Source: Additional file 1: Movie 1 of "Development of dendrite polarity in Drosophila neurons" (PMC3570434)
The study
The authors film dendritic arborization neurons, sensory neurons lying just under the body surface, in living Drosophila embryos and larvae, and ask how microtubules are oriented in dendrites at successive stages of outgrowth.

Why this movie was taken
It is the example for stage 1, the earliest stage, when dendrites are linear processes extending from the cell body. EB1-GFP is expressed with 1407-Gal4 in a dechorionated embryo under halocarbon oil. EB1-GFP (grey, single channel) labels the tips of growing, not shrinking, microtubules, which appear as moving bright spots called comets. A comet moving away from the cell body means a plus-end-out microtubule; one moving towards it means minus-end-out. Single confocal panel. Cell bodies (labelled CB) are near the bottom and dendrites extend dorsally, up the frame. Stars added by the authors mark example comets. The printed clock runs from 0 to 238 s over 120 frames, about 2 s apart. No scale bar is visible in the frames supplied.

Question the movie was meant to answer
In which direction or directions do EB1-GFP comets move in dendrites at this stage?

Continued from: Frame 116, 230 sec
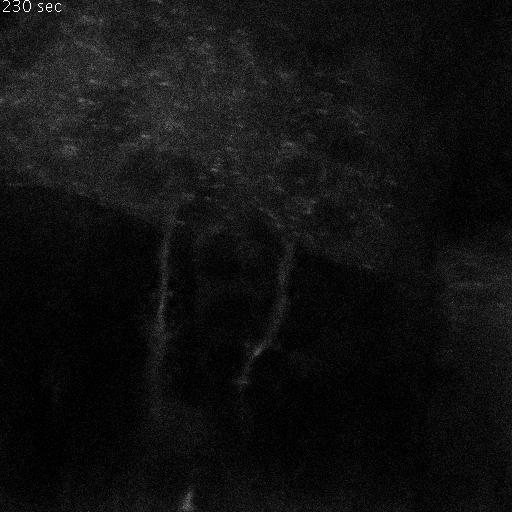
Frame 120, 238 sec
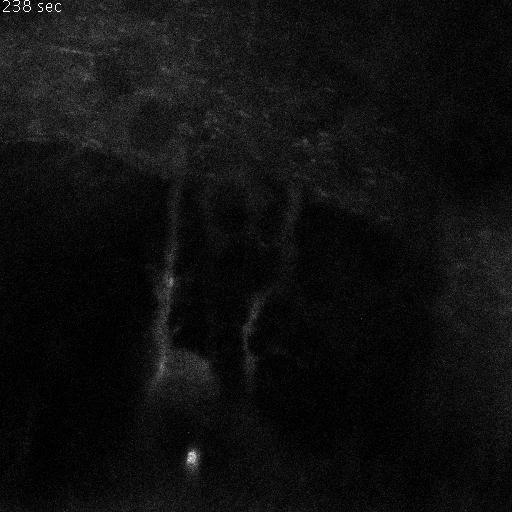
The body wall relaxes, carrying both neurons back dorsally, fastest during the first four seconds. The somata, dendrites and tissue margins now move by more similar amounts, unlike the preceding uneven contraction. The brighter soma and the projection beside its dendrite base return to focus, so neither is new growth.

In the fainter dendrite, the lower EB1 spot keeps its place relative to the cells and shows fine sideways extensions, favouring a local pool or crossing process. The patch at the bend, which I called too brief, closes steadily on that spot from 230 to 236 s and, as a longer streak, lies closer still at 238 s, at about the pace of the earlier comets. It is probably a microtubule growing toward the soma, although a straightening bend could add to the shift. A spot midway along the brighter dendrite, distinct by 238 s, rides with its shaft.

The movie therefore ends with several inward runs in both neurons and about three short outward runs in one: mixed polarity with a minus-end-out bias, from few comets.

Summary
Two embryonic dendritic arborization neurons hold dorsal, mostly linear dendrites while microtubules inside them grow. EB1-GFP binds each growing plus end, so a comet's heading shows which tracks are available: kinesins mostly walk toward plus ends, dynein toward minus ends. In the brighter neuron, comets ran toward the soma at about 6–30 s, 16–34 s, 48–70 s and 144–166 s, with a dim, slower one in the distal half at about 104–146 s. In the fainter neuron, comets left the distal dendrite inward at about 22–32 s and 36–80 s, another ran inward near the base at 50–72 s, and one probably at 230–238 s. Outward runs, all in the brighter neuron's proximal half, came at 136–144 s, probably 168–174 s, and 180–188 s. Other EB1 spots stayed fixed relative to the cells, suggesting pools, stalled ends or crossing processes. The body wall twitched repeatedly, most strongly at 224–230 s, then relaxed by 238 s. Tissue movement and depth changes explain most apparent lengthening, shortening and dimming; neither dendrite clearly grew in four minutes.

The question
Comets moved in both directions, mostly toward the cell body, so at least one of these stage 1 dendrites contains mixed microtubule polarity, with a minus-end-out bias. The fainter neuron's comet, starred at 46–60 s, is the strongest inward run, because it advances while the dendrite end drifts dorsally. Outward movement is best shown by the comet starred at 180–186 s and by the unstarred one at 136–144 s, both moving farther than the soma. With about nine inward and three outward runs, two cells, and comets lost to focus or background EB1, no reliable ratio can be drawn, nor mixed polarity claimed for the fainter neuron.

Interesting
1. A compact EB1 accumulation just ventral to the brighter soma persists from 0 to 238 s, changing shape at 130 and 212 s. A similar bright body lies beside the somata in the study's stage 2 movie, so it is probably a regular structure, perhaps part of another sensory neuron, rather than a chance aggregate. Its identity is uncertain. Membrane, centriole and cilium markers would test this.

2. The outward runs all began in the proximal half of the brighter dendrite, and none was clear before 136 s. Its EB1-rich basal margin seems to continue ventrally beside the soma at 130 and 212 s, possibly as a separate neurite or axon, so some outward comets might belong to that process. In larval neurons of this class, plus ends do not readily enter dendrites (PMC7394546), so early entry would matter. Confidence is low to moderate. Single-cell labelling and volume imaging could assign each comet to its process.

3. The rings between the distal dendrites are probably neighbouring labelled cells, with EB1-GFP cytoplasm around dark nuclei, because the stage 2 movie shows such cells plainly in the same place. They may be support cells of a nearby sense organ, which is a guess. Comets at their borders should not be assigned to the dendrites. A nuclear marker with a glial or support-cell marker would settle this.

